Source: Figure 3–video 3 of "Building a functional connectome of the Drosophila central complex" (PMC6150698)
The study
The authors test pairs of central complex cell types in brains dissected from adult female Drosophila. They activate one type with light and image calcium in a possible partner by two-photon microscopy.

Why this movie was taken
It is an example recording for one pair. E-PG neurons express CsChrimson (light-activated channel); PF-LCre neurons express GCaMP6m (brighter when calcium rises). Their arbors overlap in the protocerebral bridge (PB); the imaged region is not labelled, though the PB is likely. Stimulation is a train of 2 ms, 590 nm pulses at 30 Hz. Top left: average fluorescence projection (false colour), with the measured region outlined in yellow. Top right: diagram of the pair, stimulated cell left, imaged cell right. Bottom left: the fluorescence movie (false colour; brighter colours presumably mean more signal). Bottom right: ΔF/F0 against time in seconds, about -3 to 13.7 s; the grey band, about 0 to 1 s, is the stimulation. No frame clock or scale bar is visible.

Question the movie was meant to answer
Does PF-LCre fluorescence change when E-PG neurons are activated, and if so, when and how?

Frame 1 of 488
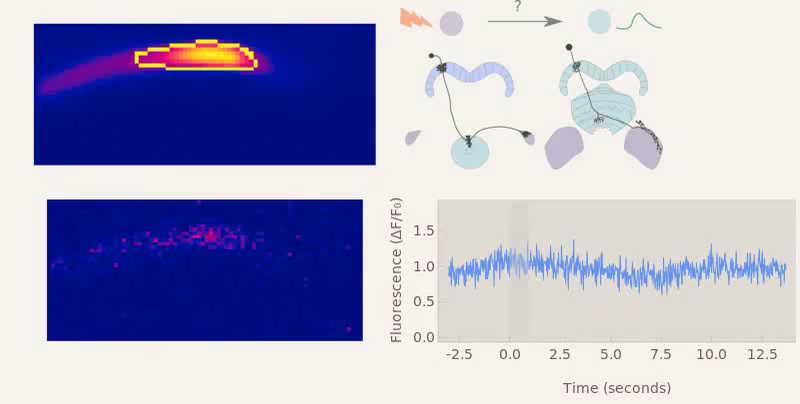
E-PG and PF-LCre neurons are two columnar cell types of the central complex, the fly's navigation centre. In other work, E-PG neurons receive input in the ellipsoid body, carry a heading signal and send output to the bridge and gall. PF-LCre neurons are thought to take input in the bridge and fan-shaped body and to output to the lateral accessory lobe and crepine, so they could help turn heading into steering.

The experiment asks whether E-PG activity reaches PF-LCre neurons. Light will open CsChrimson and depolarise E-PG neurons. Excitation should raise PF-LCre calcium and GCaMP6m signal. Inhibition could lower it, but only if resting calcium leaves room to fall. Even a response could pass through intermediates, such as the bridge's Δ7 neurons.

At this moment, probably before stimulation, PF-LCre arbors show weak, resting GCaMP6m fluorescence: scattered signal along a curved band, probably part of the bridge, densest within the measured segment. The speckle mostly reflects few photons per frame, not separate calcium events. The trace, already plotted in full, stays near 1 (apparently F/F0 despite its label), with no steep rise at stimulation. Its slow sag to about 0.85 near 6–8 s is too gradual to be a fast synaptic response, and one recording cannot say whether it has anything to do with E-PG input.

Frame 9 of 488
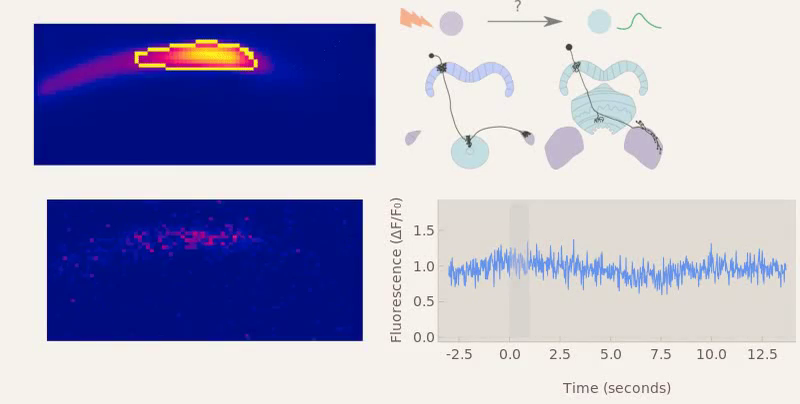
PF-LCre neurons are still at rest, with no sustained calcium change. A marker that briefly appears on the trace near -1.8 s supports the earlier guess that E-PG neurons have not yet been stimulated. GCaMP6m signal stays concentrated in the same arbor segment. Its grains look more spread out along the segment now, but they rearrange just as much from frame to frame, so this is not calcium spreading between columns. GCaMP6m typically takes hundreds of milliseconds to dim after calcium falls, so such fast flicker is probably photon noise.

This resting period shows how far the signal moves without E-PG drive. The plotted trace climbs slowly from about 0.9 to 1.05 before the light comes on, a drift of about 0.15, somewhat smaller than the later dip of about 0.2. PF-LCre signal can therefore wander nearly that far unaided, which weakens the case for assigning the dip to E-PG input. Slow spontaneous activity in PF-LCre neurons or slight tissue movement could cause either, and this recording cannot separate them.

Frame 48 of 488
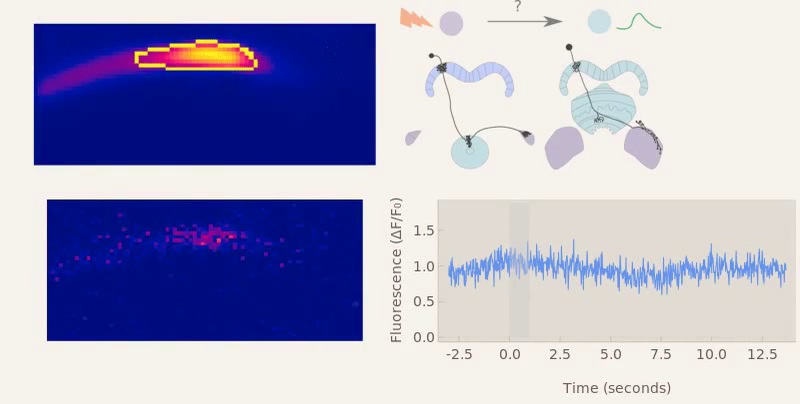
PF-LCre neurons remain at rest, and E-PG neurons have still not been driven: the trace marker, when visible, moves from about -1.6 to -0.9 s, so the light is probably still more than half a second away. GCaMP6m signal stays in the same part of the arbor, where the average projection is also brightest. That fixed place probably reflects how much labelled arbor lies in focus there, rather than a patch of activity. Single bright grains come and go without growing or travelling, so no calcium wave or moving activity peak is visible along the band.

This interval falls within the slow rise in the trace, which is too small to pick out by eye in the arbors. Because the rise begins without the stimulating light, the slightly higher level at light onset cannot by itself count as excitation by E-PG neurons. A convincing response would need a clear change of slope or level after the pulses begin.

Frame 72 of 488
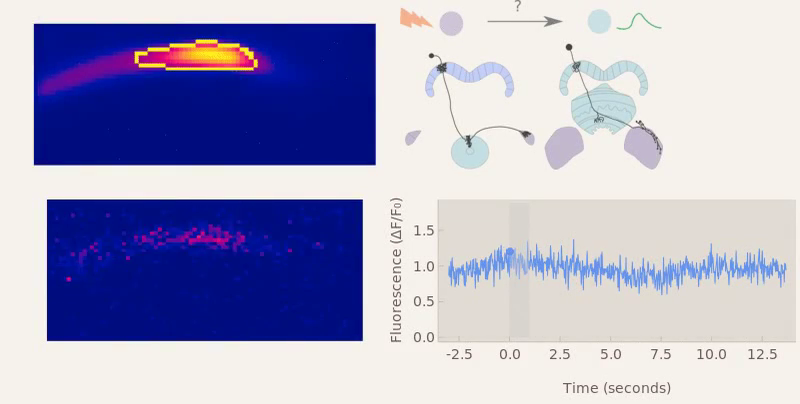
E-PG neurons are reaching the moment of activation: the trace marker now sits at about 0 s, the edge of the stimulation period. PF-LCre neurons have shown no calcium response that could be assigned to them. CsChrimson opens within milliseconds, but E-PG firing, transmitter release (probably acetylcholine) and calcium entry into PF-LCre arbors must follow, and GCaMP6m typically needs tens to hundreds of milliseconds to brighten. Even a strong connection would therefore be barely visible yet.

GCaMP6m signal looks slightly fuller along the measured segment, and the marker reads about 0.8 near -0.5 s but about 1.2 from -0.3 s to now. That increase precedes the light and lies within the trace's rapid scatter, so it is mostly noise on top of the slow drift. PF-LCre neurons thus enter stimulation near the top of that drift, so a gentle decline afterwards could be the drift reversing rather than inhibition by E-PG neurons.

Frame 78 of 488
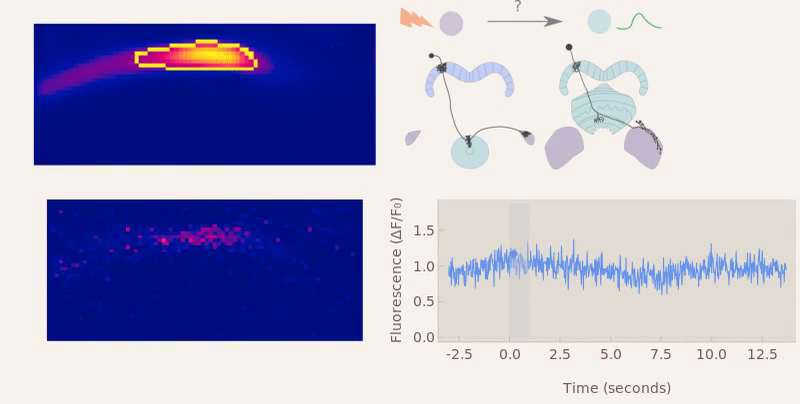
E-PG neurons are now probably being driven. The trace marker sits inside the stimulation period at nearly 0.2 s, so about five light pulses have probably been delivered. PF-LCre neurons show no matching calcium rise. GCaMP6m grains look more tightly clustered in the middle of the measured segment, but they shuffle as much as before the light. The marker drops from about 1.2 to about 1.0 and is back near 1.2 within about 0.2 s. Both levels lie within the resting scatter, and the change is too brief to be excitation or inhibition.

A strong, direct excitatory synapse should be starting to brighten GCaMP6m about now, while weak or indirect input could take longer, so this flat start argues only against large, fast excitation. The surroundings of the arbor stay dark, so stimulation light is not obviously contaminating the signal. E-PG firing itself is not recorded here, so its activation is inferred from the protocol.

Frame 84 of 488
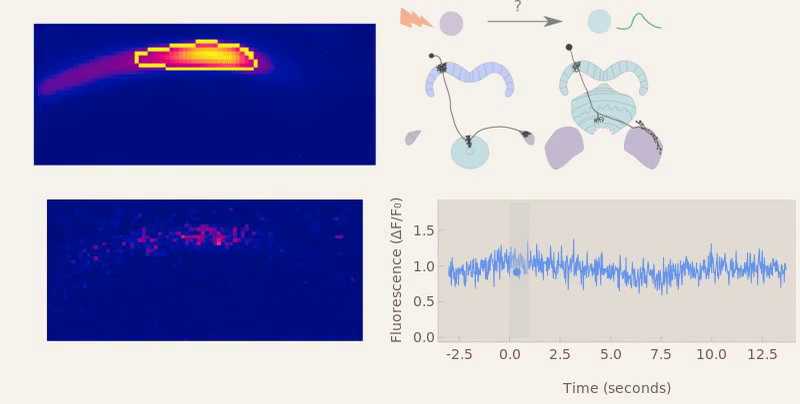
E-PG neurons are now about a third of a second into activation, having probably received around ten light pulses, yet PF-LCre neurons still show no sustained calcium rise. The trace marker climbs from about 1.2 to 1.25 and then drops to about 0.9 within roughly 0.1 s. A drop that fast and brief is more likely photon noise than calcium clearing, because GCaMP6m is typically slower to dim. The GCaMP6m grains cluster along the segment, then become patchier as a few appear farther out along the band, with no steady growth or travel.

By now a strong direct excitatory input should be building up from pulse to pulse, so its absence counts more than the flat start did. Weak excitation remains possible. The indirect route through Δ7 neurons would more likely inhibit: these neurons are glutamatergic, and in other recordings the related PFL2 and PFL3 neurons receive heading-dependent inhibitory potentials that probably come from them (PMC10881397). One low reading does not show such inhibition.

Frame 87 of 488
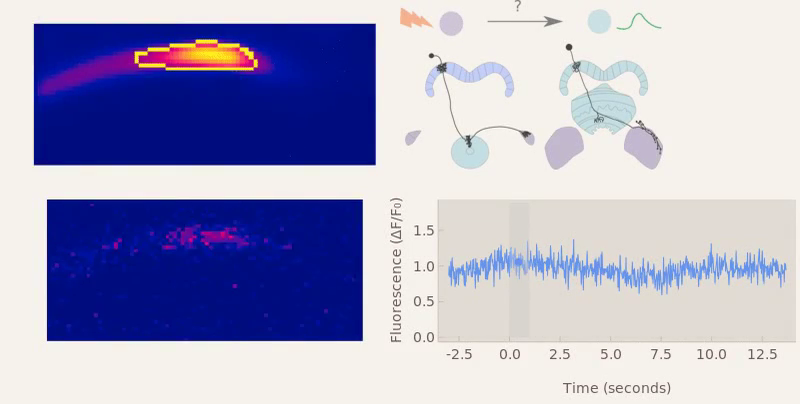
PF-LCre neurons still hold their resting calcium level nearly halfway through E-PG activation, after probably a dozen or so light pulses. The trace marker is back near 1.05 at about 0.45 s, so the low reading of 0.9 lasted no more than about 0.1 s. That quick recovery fits noise better than the onset of inhibition, which should persist or deepen as pulses continue.

GCaMP6m grains now fill the measured segment more compactly, with fewer farther out along the band, but the regional signal only returns to its earlier range. The arbor is therefore not recruiting or losing active columns in any lasting way.

Overlapping arbors need not share synapses, so E-PG neurons may simply not contact these cells effectively. Alternatively, their input may be too weak to open PF-LCre calcium channels without other drive. GCaMP6m could miss such subthreshold input, so the flat signal does not rule out a connection.

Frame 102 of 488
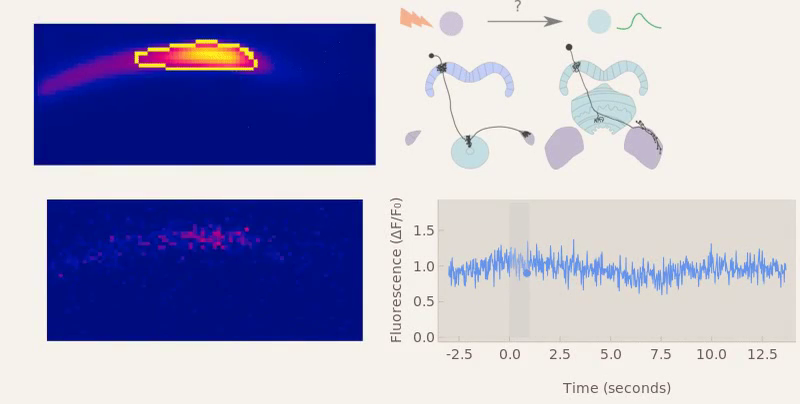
PF-LCre neurons have gone through nearly the whole second of E-PG activation, probably about 25 light pulses, without a sustained calcium change. The trace marker moves from about 1.05 at 0.45 s to about 0.9 near 0.85 s, but it wavers on the way and stays within the resting scatter. The plotted trace then returns to around 1.05 just after the light, so these lower readings do not show inhibition building up.

Repeated pulses should let even modest excitation accumulate, through summing synaptic potentials and the slow decay of GCaMP6m. Inhibition relayed through Δ7 neurons would typically add only tens of milliseconds, so it too has had time to act. In another recording from this study, P-EN1 signal falls steeply within about 0.7 s of GL-N1 activation, so GCaMP can report strong inhibition here when resting calcium is high enough. GCaMP6m grains in PF-LCre arbors briefly concentrate in the middle of the measured segment and then disperse, with no lasting recruitment of columns. Strong excitation now looks unlikely, but subthreshold input, inhibition at low resting calcium or slow neuromodulation after the light remains possible.

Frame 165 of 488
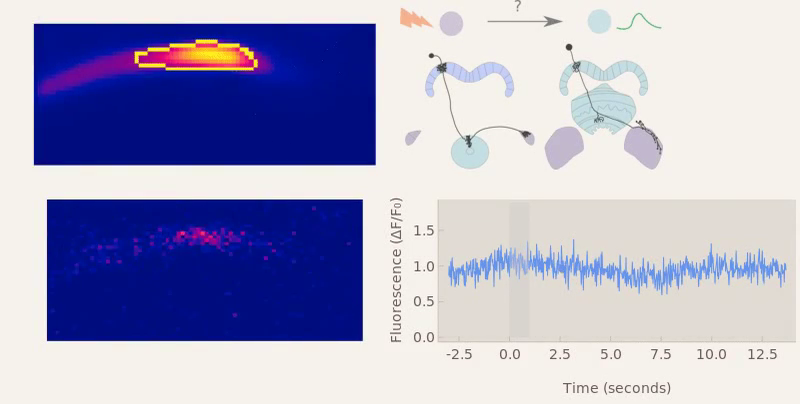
PF-LCre neurons show no delayed or rebound response after E-PG activation ends. The light has probably been off for about 1.6 s. CsChrimson typically closes within tens of milliseconds, so direct drive to E-PG neurons should have stopped, although recurrent activity could outlast it.

If PF-LCre neurons had been strongly inhibited, release might produce rebound firing and a calcium rise, as P-EN1 neurons show after GL-N1 activation in another recording from this study; if they had been excited, GCaMP6m should now be dimming from a peak. Neither is seen. The marker reads about 0.9 near 1.4 s and about 1.3 near 2 s, when a few grains in the segment look brighter, but they then scatter again. The plotted peak is equally brief, too short for typical GCaMP6m decay, so it is probably noise.

The averaged trace is near 1.05 just after the light and has eased to about 1.0 by now. This is the start of a gentle decline, so the order in time alone would allow a slow E-PG effect, but the fall is no steeper than the drift before the light. Delayed excitation through a slow relay or recurrent loop has no support so far.

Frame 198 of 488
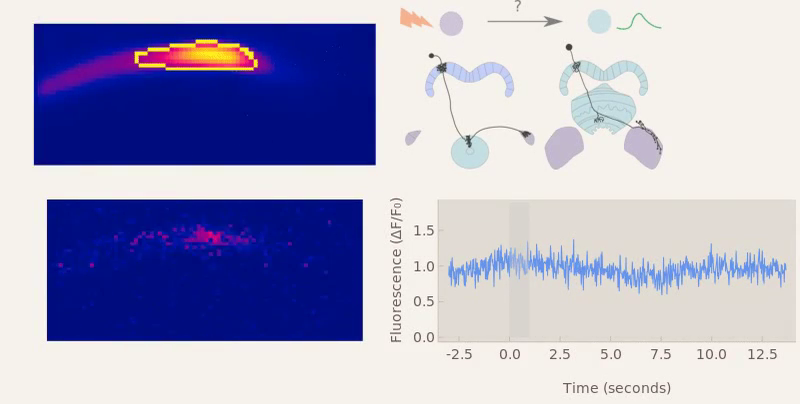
PF-LCre neurons remain near their resting calcium level, now about 2.5 s after E-PG activation ended, with no late response. The marker dips to about 0.75 near 2.8 s and is back near 1.05 about 0.1 s later, too brief for a real loss and recovery of calcium reported by GCaMP6m. Single bright grains in the segment likewise vanish by the next view, and no column stays active.

E-PG neurons form a recurrent loop with P-EN neurons that could in principle sustain activity after the light, but this recording gives no sign of such activity reaching PF-LCre neurons. Sustained E-PG activity would also drive Δ7 neurons, which probably inhibit their targets, and that route would be hard to see here if resting calcium is already low. The gentle decline remains within the slow drift, so it does not demonstrate inhibition.

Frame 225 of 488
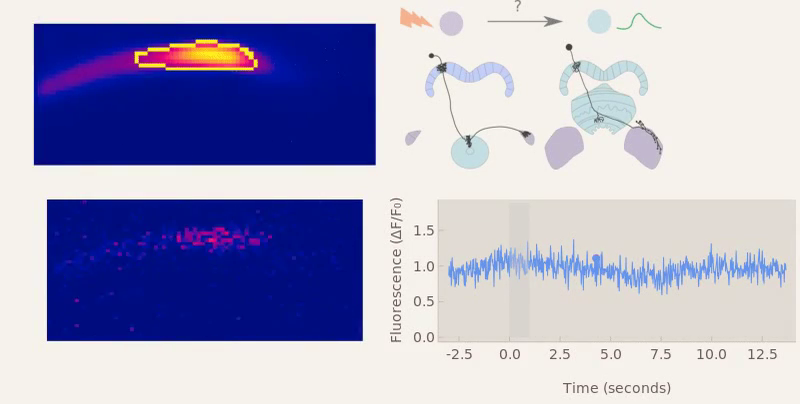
PF-LCre neurons still hold near their resting calcium level, now about 3.3 s after E-PG activation ended. The trace marker reads about 1.1 near 4.3 s, above the gently falling average, so the decline is not a steady loss of calcium. GCaMP6m grains gather in the middle of the segment and then spread more evenly along it, as they did before the light, with no column staying active.

GCaMP6m would by now have largely decayed from any brief calcium rise during the light, so the window for a fast synaptic response has closed. A slower metabotropic effect could still lie within the coming dip. The plotted trace later climbs back towards 1, so bleaching alone cannot explain that dip; tissue drift or spontaneous activity remains as likely as E-PG input, and only repeats could separate them.

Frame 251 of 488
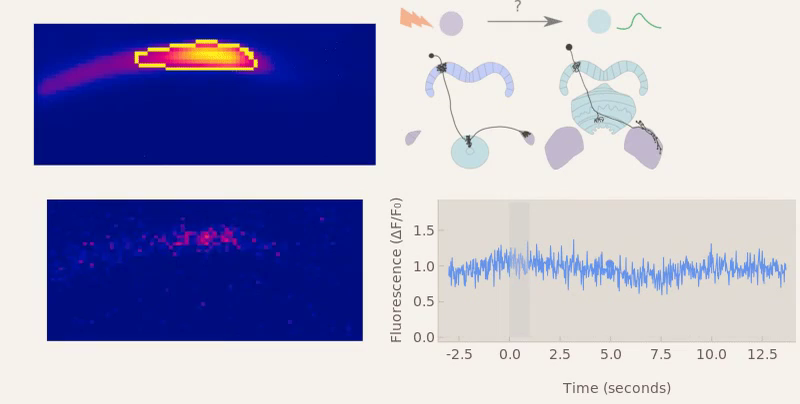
PF-LCre neurons stay near resting calcium about 4 s after E-PG activation ended. The trace marker reads about 1.15 near 4.5 s and about 1.0 near 5 s, both within the resting scatter around a gently falling average. A brighter knot of GCaMP6m grains appears mid-segment with the higher reading but breaks up within about 0.15 s, faster than GCaMP6m typically dims, so it is probably noise rather than a column firing.

Slow inhibition through G-protein-coupled receptors usually develops over hundreds of milliseconds to about a second in other neurons. Such inhibition should already be established and perhaps fading, whereas the trace has yet to reach its lowest level. This weakens, without excluding, a metabotropic origin for the dip.

PF-LCre neurons may instead need fan-shaped body input to coincide with bridge input before they fire. A dissected brain, without sensory or walking signals, may not supply it, but that is a guess.

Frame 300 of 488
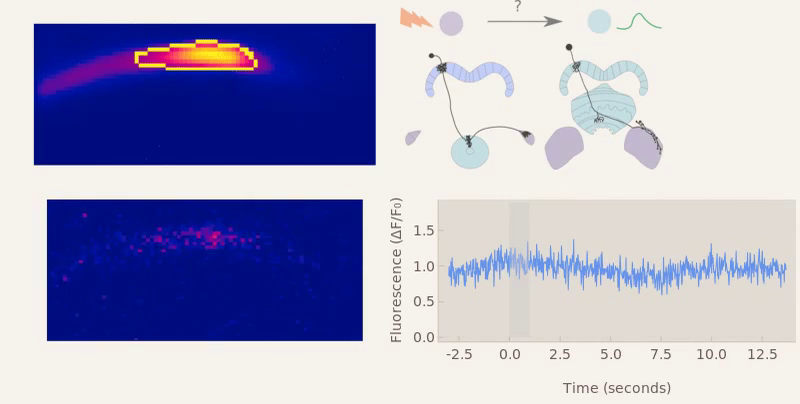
PF-LCre neurons are entering the shallow low phase of their slow drift, about 5.3 s after E-PG activation ended, with no change tied to the light. The marker reads about 0.7 several times between 5.3 and 6.2 s, but the surrounding trace averages nearer 0.85, so most of each low reading is noise. GCaMP6m grains thin out mid-segment and then cluster again within about a quarter of a second, and no column switches off in a lasting way.

If this dip is a real fall in calcium, resting PF-LCre calcium has some room to drop, and strong inhibition during the light should have lowered it too. Its absence then would argue against strong E-PG inhibition, including through Δ7 neurons. If the arbor is instead slipping slightly out of focus, the dip says nothing about that reserve. The band has crept very slightly across its own width since the light ended, by only a few percent of that width. This shows that the tissue is not perfectly still, so an accompanying shift in depth is plausible.

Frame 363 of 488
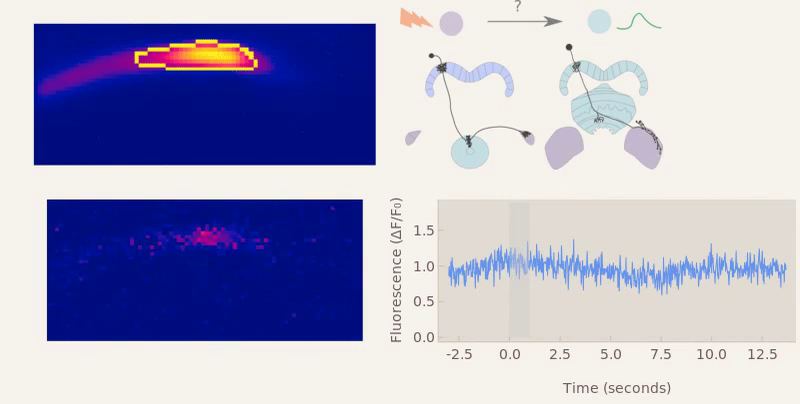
PF-LCre neurons pass through the lowest part of their slow drift, about 6 to 7 s after E-PG activation ended, and begin to recover without a new stimulus. The trace marker falls from about 1.1 near 6.6 s to about 0.7 near 7.2 s, then reads about 0.6 at both 7.5 and 7.8 s. Those are isolated noisy readings, because the trace around them averages nearer 0.85. GCaMP6m grains dim and loosen across the measured segment, then regather in its middle, so no single column switches off for good.

The trough is only slightly below the 0.9 level at the start of the recording, so PF-LCre signal may simply be wandering around a resting mean. Fast transmitter inhibition would have ended seconds ago, and the trough is late even for most G-protein signalling. A slow neuromodulator or peptide could act on this timescale, but nothing here ties it to E-PG neurons. A shared focus shift would also dim the whole segment together.

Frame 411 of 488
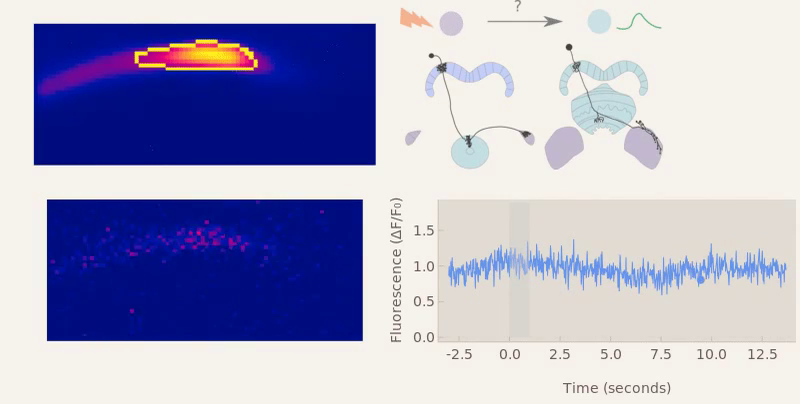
PF-LCre neurons drift back toward their resting level about 7 to 8.5 s after E-PG activation ended, with nothing in the protocol to trigger it. The trace marker reads about 0.7 near 8.3 s, 1.1 near 8.75 s and 0.8 near 9.5 s. These are scattered readings around an average rising from about 0.85 to 0.95. GCaMP6m grains gather in the segment and are now sparser and more spread along the band, but no cluster lasts or travels.

This climb is about as slow and small as the one before the light, so E-PG drive is not needed to produce it. Spontaneous changes in PF-LCre calcium or a small focus shift remain the likeliest causes.

The return also argues against lasting loss of reporter or failing cells. It does not prove that PF-LCre neurons could have responded: that would need a known excitatory input to raise their GCaMP6m signal in the same brain.

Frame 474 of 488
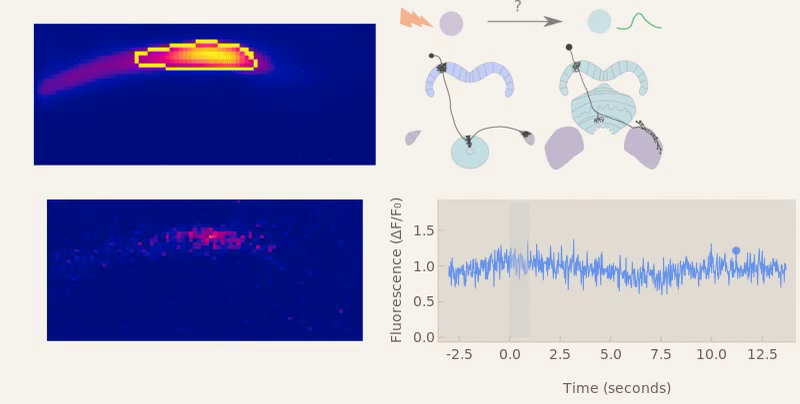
PF-LCre neurons have settled back near their resting calcium level, about 10 s after E-PG activation ended, and show no late response. The trace marker reads about 1.2 near 11.2 s, when GCaMP6m grains fill the measured segment more fully. The surrounding trace averages only about 0.95 to 1.0, though, so this reading is mostly noise. The recovery from the dip has levelled off rather than growing into activity, and no column stays bright.

The recording therefore gives no evidence that E-PG neurons strongly drive PF-LCre neurons under these conditions. One untested possibility is cancellation. Light probably activates many E-PG neurons together, unlike the localised heading bump seen in behaving flies. Direct excitation could then meet inhibition from Δ7 neurons, which E-PG neurons excite in other work, leaving little net calcium change. Blocking inhibition, or recording PF-LCre voltage, could separate cancelled input from no input.

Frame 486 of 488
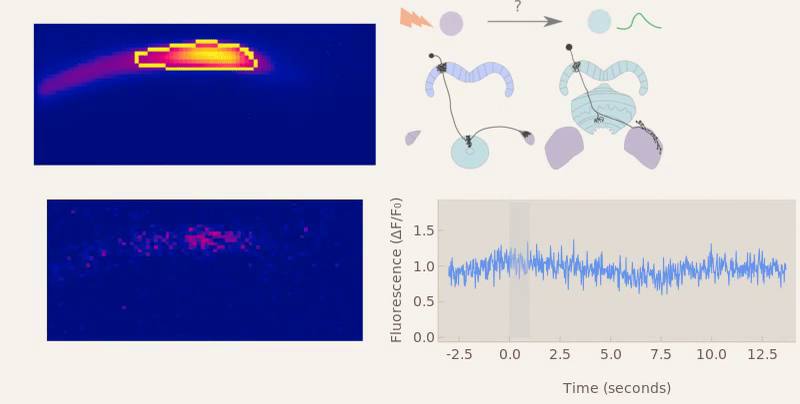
PF-LCre neurons end the movie at their resting calcium level, more than 10 s after E-PG activation ended, and nothing lasting changes over this stretch. The trace marker falls from about 1.2 to about 0.8 within roughly 0.1 s near 11.3 s and ends near 1.0. GCaMP6m typically dims more slowly than that, so this is probably noise, and the plotted trace stays flat near 0.95 to 1.0 until 13.7 s. Grains regroup within the measured segment, with a few farther out along the band, and none persists or travels.

This recording therefore gives no detectable fast PF-LCre calcium response to E-PG activation and no delayed rise. The only later change, the slow dip, cannot be tied to E-PG neurons or cleared of them by a single trial. In electron-microscopy maps, every cell type downstream of E-PG neurons in the bridge also receives Δ7 input (PMC9477501), so heading information may reach these cells partly as inhibition, which calcium imaging at low resting levels reports poorly. That remains a guess: one recording cannot distinguish absent, weak and inhibitory input. Repeats, confirmed E-PG firing and voltage recordings would be needed.

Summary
E-PG neurons carry a heading signal to the protocerebral bridge in other work, and PF-LCre neurons probably take input there. Here light should drive E-PG neurons through CsChrimson, while GCaMP6m reports PF-LCre calcium.

From about -3 to 0 s, PF-LCre neurons sat at rest, with the trace drifting from about 0.9 to 1.05 (apparently F/F0). During E-PG activation, 0 to 1 s, their calcium stayed within this resting scatter although pulses could have summed. No rebound or delayed rise followed. From about 1.5 s the signal sank gently to about 0.85 near 6–8 s, then recovered to about 0.95–1.0 by 10 s and held there until the end.

GCaMP6m signal stayed in the same arbor segment, and no column stayed active or silent and no activity travelled. The fast flicker was probably photon noise. The arbor band crept very slightly across its own width after the light, by a few percent of that width. PF-LCre neurons therefore looked steady apart from slow drift, which could be spontaneous calcium change or a focus shift.

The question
PF-LCre fluorescence showed no detectable change locked to E-PG activation. It averaged about 1.05 during the light and 1.06 in the second before, so a sustained change of more than about 5% would probably have shown (frames 72–102), and no delayed rise appears (frames 165–251). In other recordings from this study, the same one-second light evokes a large GCaMP rise in SMPL-L neurons when PF-LCre neurons are activated, and a deep fall with rebound in P-EN1 neurons when GL-N1 neurons are activated. Nothing of that size or speed occurs here. The later dip (frames 300–363) follows the light but is much slower than either response, and a similar, slightly smaller drift preceded the light, so it cannot be assigned to E-PG neurons.

The movie answers clearly for this recording: no strong, fast calcium response. It answers only partly whether E-PG neurons influence PF-LCre neurons. Weak, subthreshold, inhibitory or slow modulatory input could be missed, E-PG firing was not measured, and a single recording cannot show repeatability. Inhibition is a real possibility: in the related PFL2 and PFL3 neurons most heading input comes through glutamatergic Δ7 neurons and probably arrives as inhibition (PMC10881397).

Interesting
1. PF-LCre signal drifts over several seconds, rising before the light and dipping near 6–8 s. This could be spontaneous or neuromodulated calcium change, or movement in depth. The segment dims together and the arbor creeps slightly sideways as it dims, which fits movement, but the signal partly recovers without the arbor clearly moving back. Confidence in a biological cause is low. Recordings without stimulation, with a calcium-insensitive red marker in the same cells, would separate them.

2. PF-LCre arbors are unevenly bright: the average projection peaks in one segment, continues dimly along one side of the band and fades on the other. This probably reflects focus or arbor density, but regional differences in reporter level or resting calcium are possible. A volume scan with a structural marker would test this. The unevenness is clear, its cause uncertain.

3. PF-LCre neurons show no rebound after the light ends, whereas P-EN1 neurons rebound well above rest after GL-N1 activation in another recording from this study. This weakly argues against strong inhibition being released, but not every neuron rebounds. Recording voltage while depolarising PF-LCre neurons would reveal hidden inhibition, and blocking glutamate receptors would test whether Δ7 neurons contribute. Confidence is low.

